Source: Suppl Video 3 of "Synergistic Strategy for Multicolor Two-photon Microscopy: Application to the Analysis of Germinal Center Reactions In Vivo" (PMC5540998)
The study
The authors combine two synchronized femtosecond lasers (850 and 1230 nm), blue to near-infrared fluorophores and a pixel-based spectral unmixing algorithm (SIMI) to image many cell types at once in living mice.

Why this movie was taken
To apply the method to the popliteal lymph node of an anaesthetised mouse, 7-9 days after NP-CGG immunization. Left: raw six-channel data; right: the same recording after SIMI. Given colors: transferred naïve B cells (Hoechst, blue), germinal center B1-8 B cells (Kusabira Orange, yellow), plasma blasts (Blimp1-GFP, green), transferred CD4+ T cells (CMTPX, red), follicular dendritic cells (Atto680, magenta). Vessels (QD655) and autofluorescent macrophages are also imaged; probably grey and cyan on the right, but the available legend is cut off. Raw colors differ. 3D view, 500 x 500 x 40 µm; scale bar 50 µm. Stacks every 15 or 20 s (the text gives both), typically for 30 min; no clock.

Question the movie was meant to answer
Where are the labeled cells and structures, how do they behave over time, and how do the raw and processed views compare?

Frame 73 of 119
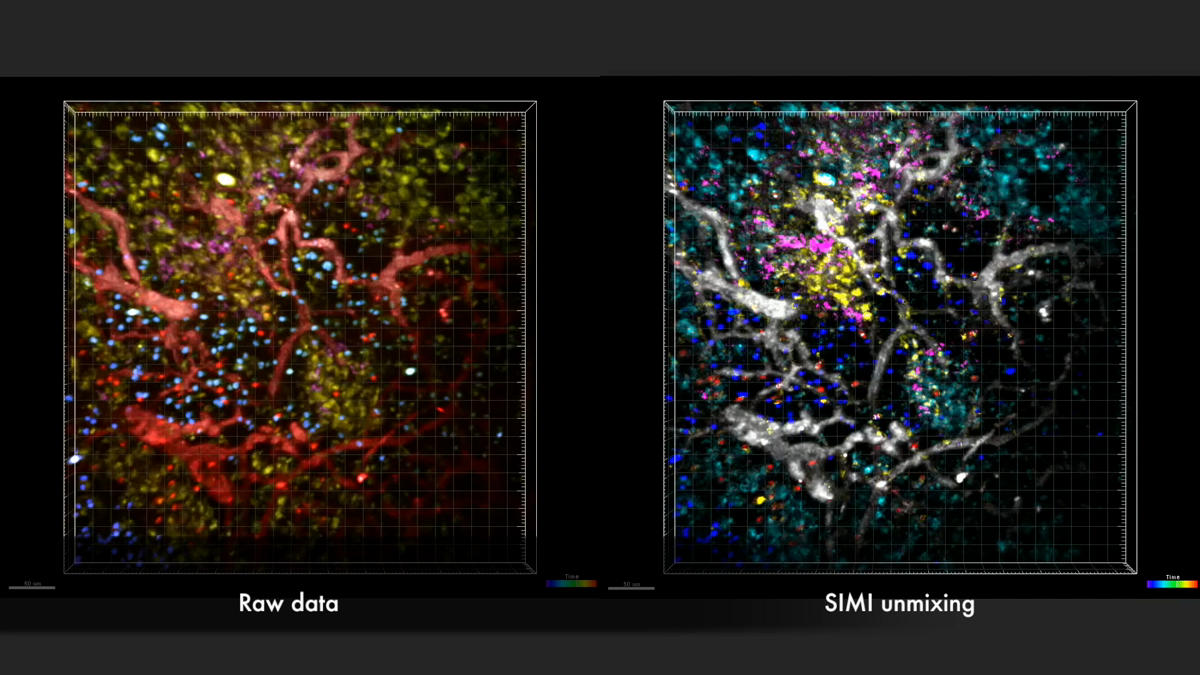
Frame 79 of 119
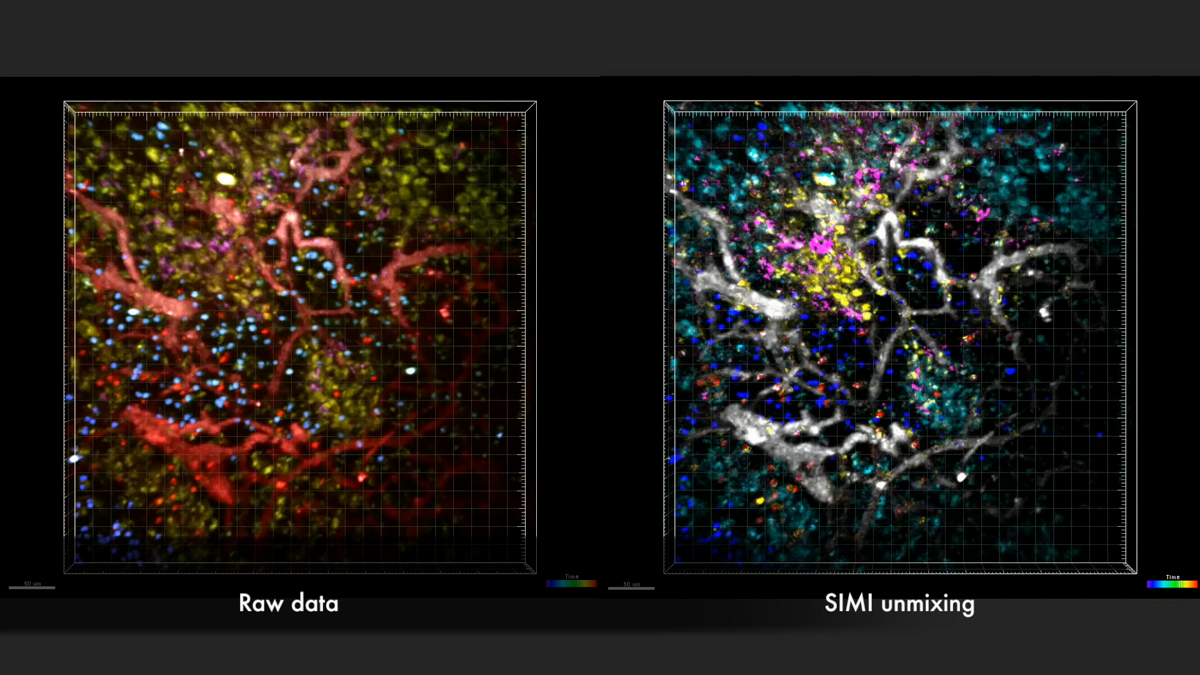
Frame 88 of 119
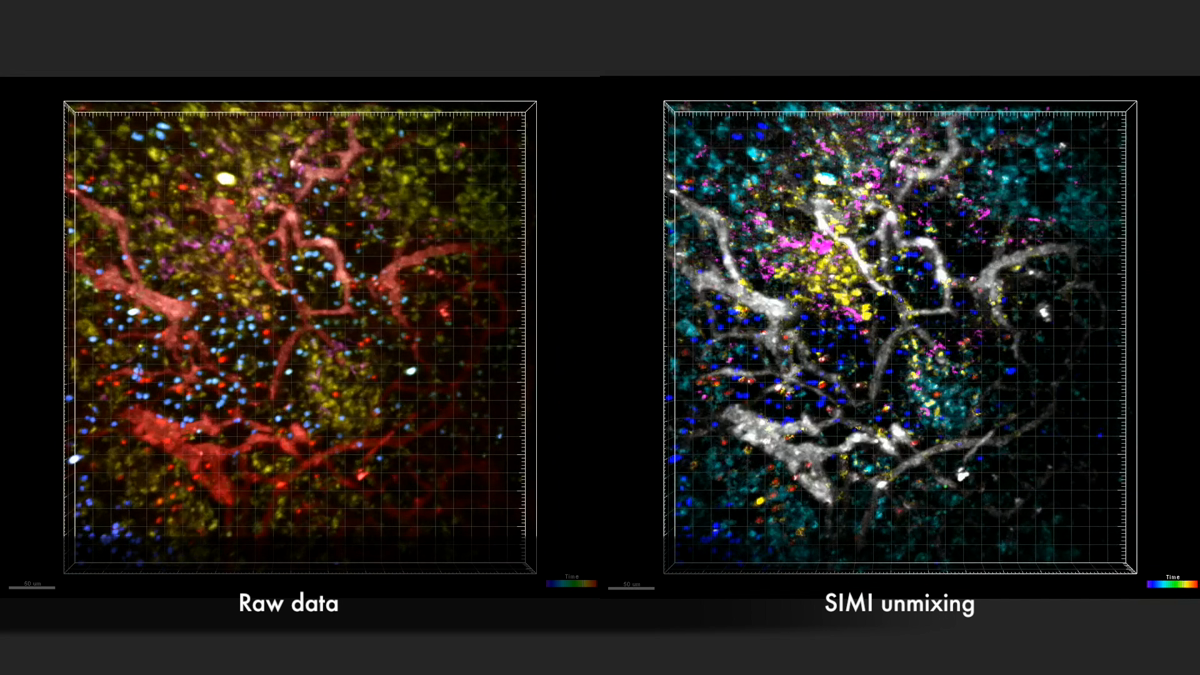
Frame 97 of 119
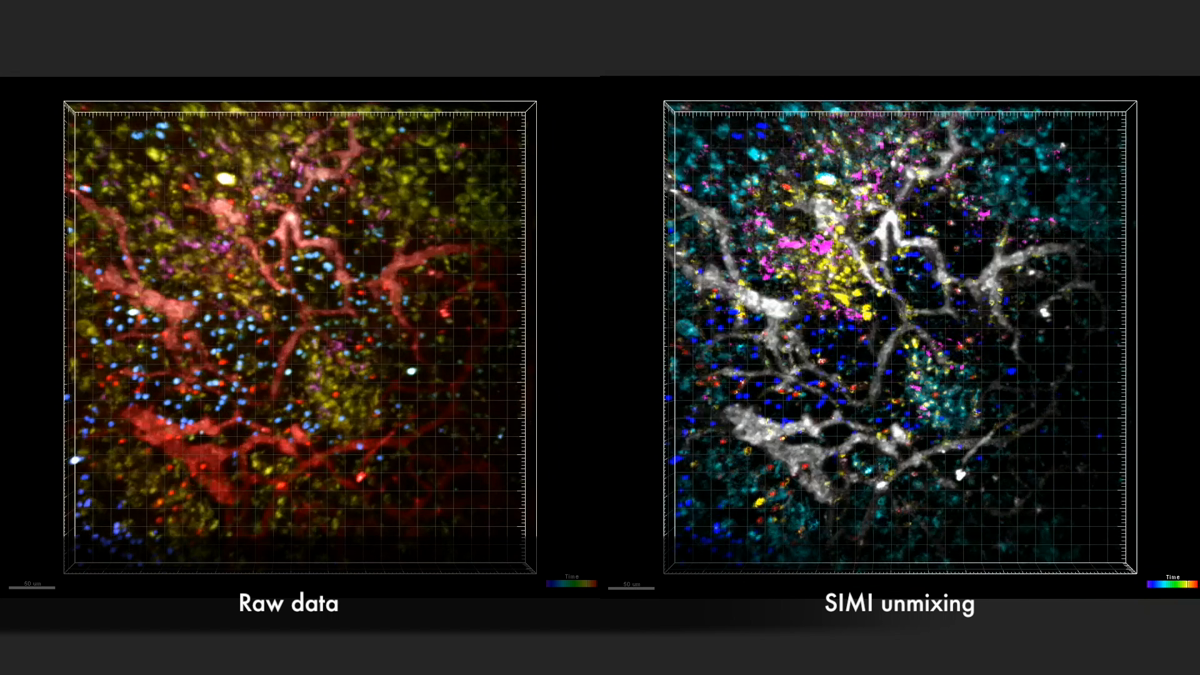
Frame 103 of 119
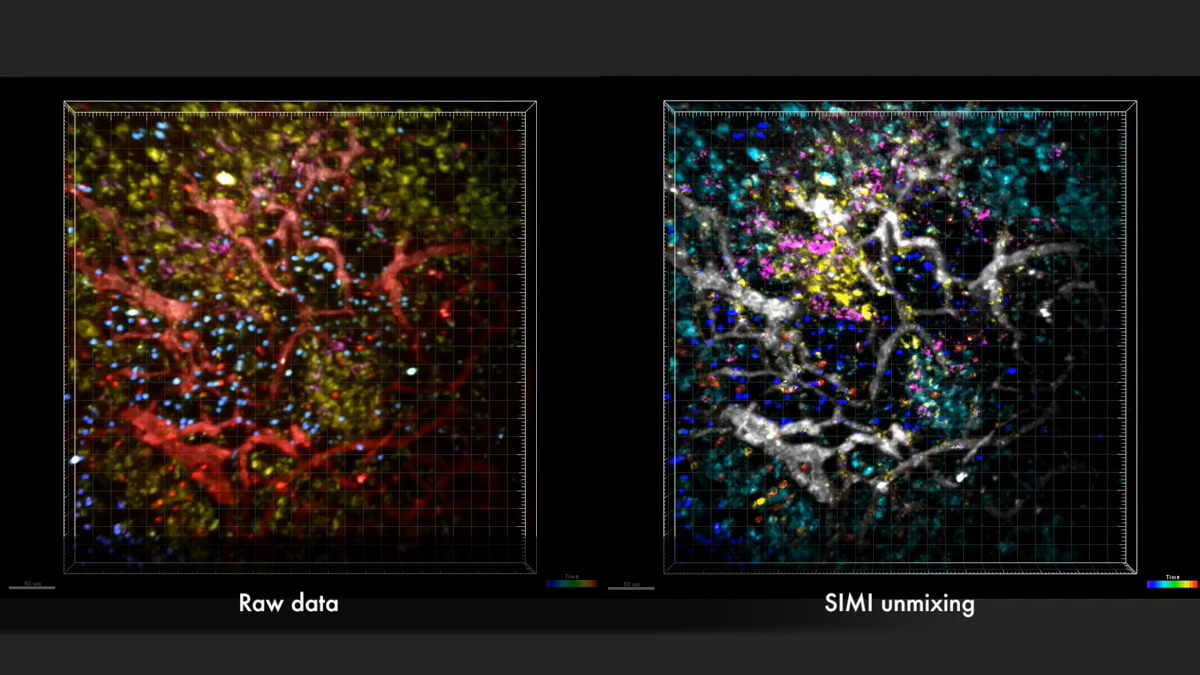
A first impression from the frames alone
One T cell stays among germinal center B1-8 cells for minutes while other T cells crawl. Seen: a bright CMTPX T cell appears among the B1-8 cells in the raw view and stays close to the same spot to the end, about 4-5 minutes, while T cells outside cover 7-12 µm in one to three stacks. No path leads to it, so it probably rose from another depth or brightened. Known: helper T cells in germinal centers usually make short contacts with B cells and sometimes pause. Inference: this could be a cognate T-B contact, a resident helper T cell, or a dying or engulfed T cell. Only position in projection is secure.

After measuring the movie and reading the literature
A probable T cell pauses briefly among B cells
One red object, probably a dye-labeled T cell, appears over the germinal center B cells, holds its place for roughly three minutes and then moves off, an ordinary pause that most well-tracked T cells in the same movie also show.

Helper T cells in germinal centers crawl and make brief stops with B cells. The first reader saw one red cell stop among the orange B1-8 cells while others moved. What a stop means needs depth, spectrum, antigen specificity and a helper-cell marker; none can be tested in a projected movie, so this report covers one object in one recording.

The object is real. It brightens over about two stacks around frames 71-77 and is visible in 16 of 16 stacks from frame 74 to the end, about 5 minutes at 20 s per stack. Drift at onset is under 0.3 pixel. It is lymphocyte-sized. No lateral approach is seen; arrival from depth is inferred.

It does not stay put throughout. It is confined for 11 stacks, about 3 minutes, then elongates and shifts about 7 µm while fading, partly during a focus shift.

Its identity is probable, not proven. The unmixed panel paints it as vessel in 15 of 15 matched detections, which counts against a T cell. But the authors' fingerprints of the T-cell dye and the vessel label nearly coincide, both dominated by the 617 nm channel, so confusion is easy. For the same reason, and because its raw color also lies in the range of vessel-class objects, color does not prove a T cell either. The best evidence is the authors' own tracking: in Video 4 their T-cell spheres sit on this object, clearly in at least four stacks, and never on one stationary vessel-class blob. No macrophage signal was found at the spot; the control was positive in 3 of 5 positions.

The contrast with other T cells does not hold. In windows of equal length, 16 of 24 red tracks are at least as confined. About half of the red tracks are too short to compare, which favors slow cells, so this shows that pausing is common and not how common. The paper's plots also contain many slow T cells, and the orange background itself changes little.

Whether it touched a B cell, and why it stopped, is untested. The transferred T cells were polyclonal, although the caption calls them follicular helper cells.

The source paper tracks this object in Video 4 but reports only pooled speeds. The nearest published result is PMC6146081: most follicular T-cell contacts with germinal center B cells last under 5 minutes. Nothing here goes beyond it. The useful remainder is a caution, inferred from one object: the unmixed view may show a T cell over the germinal center as vessel.

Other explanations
(a) Vessel label or a cell loaded with quantum dots, 0.2. For: SIMI class 15 of 15; fingerprint nearly the same as CMTPX. Against: authors' T-cell spheres, sudden arrival, late movement; not a vessel shape.
(b) Dying or engulfed T cell, 0.1. For: fixed and roundish for minutes. Against: keeps size and brightness, then elongates and moves; macrophage cyan index at the spot is negative before (-30 to -11) and during (-46 to -4), while 3 of 5 positions in macrophage areas read 55-86 (1 read 17, 1 read -6). A strong signal laid over it could hide faint cyan.
(c) Drift, repeated frames or focus step, <0.05.
Within the T-cell reading: above or below the B cells rather than among them, about 0.4, untested; resident helper cell or passing naive cell, untested.

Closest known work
Nearest: PMC6146081 (opened, passages): two-photon imaging in mouse lymph node; the vast majority of Tfh and Tfr contacts with GC B cells last under 5 min, with some longer. Same: T cells stopping for minutes with GC B cells. Differs: antigen-specific cells and defined contacts; here one cell in projection.
PMC8528402 (opened, passages): follicular T-B contacts shorter but extensive, with calcium.
PMC6099157 (opened, passages): review; T cells slow and lengthen contact with high-affinity GC B cells.
PMC10618265 (opened, passages): naive T cells join ongoing GCs, shown at days.
PMC5165234 (opened, passages): GC motility modeling, no matching event.
Left as new: nothing established.

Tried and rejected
Focus or drift as cause of onset: rejected. Lateral entry: only a dim spot about 2 px away at f71. Uniqueness of the pause: rejected, 16 of 24 matched red tracks at least as confined. Raw color as proof of T-cell identity, used in my first draft: withdrawn, since it also fits the white-class range and the fingerprints nearly coincide. Macrophage signal: none found, with a control positive in 3 of 5 positions. The first stationary-blob color check used wrong coordinates and was replaced by a check. The automatic sphere count is weak in several stacks and blob B gives a small constant difference; I rely on the images and the four strong stacks.

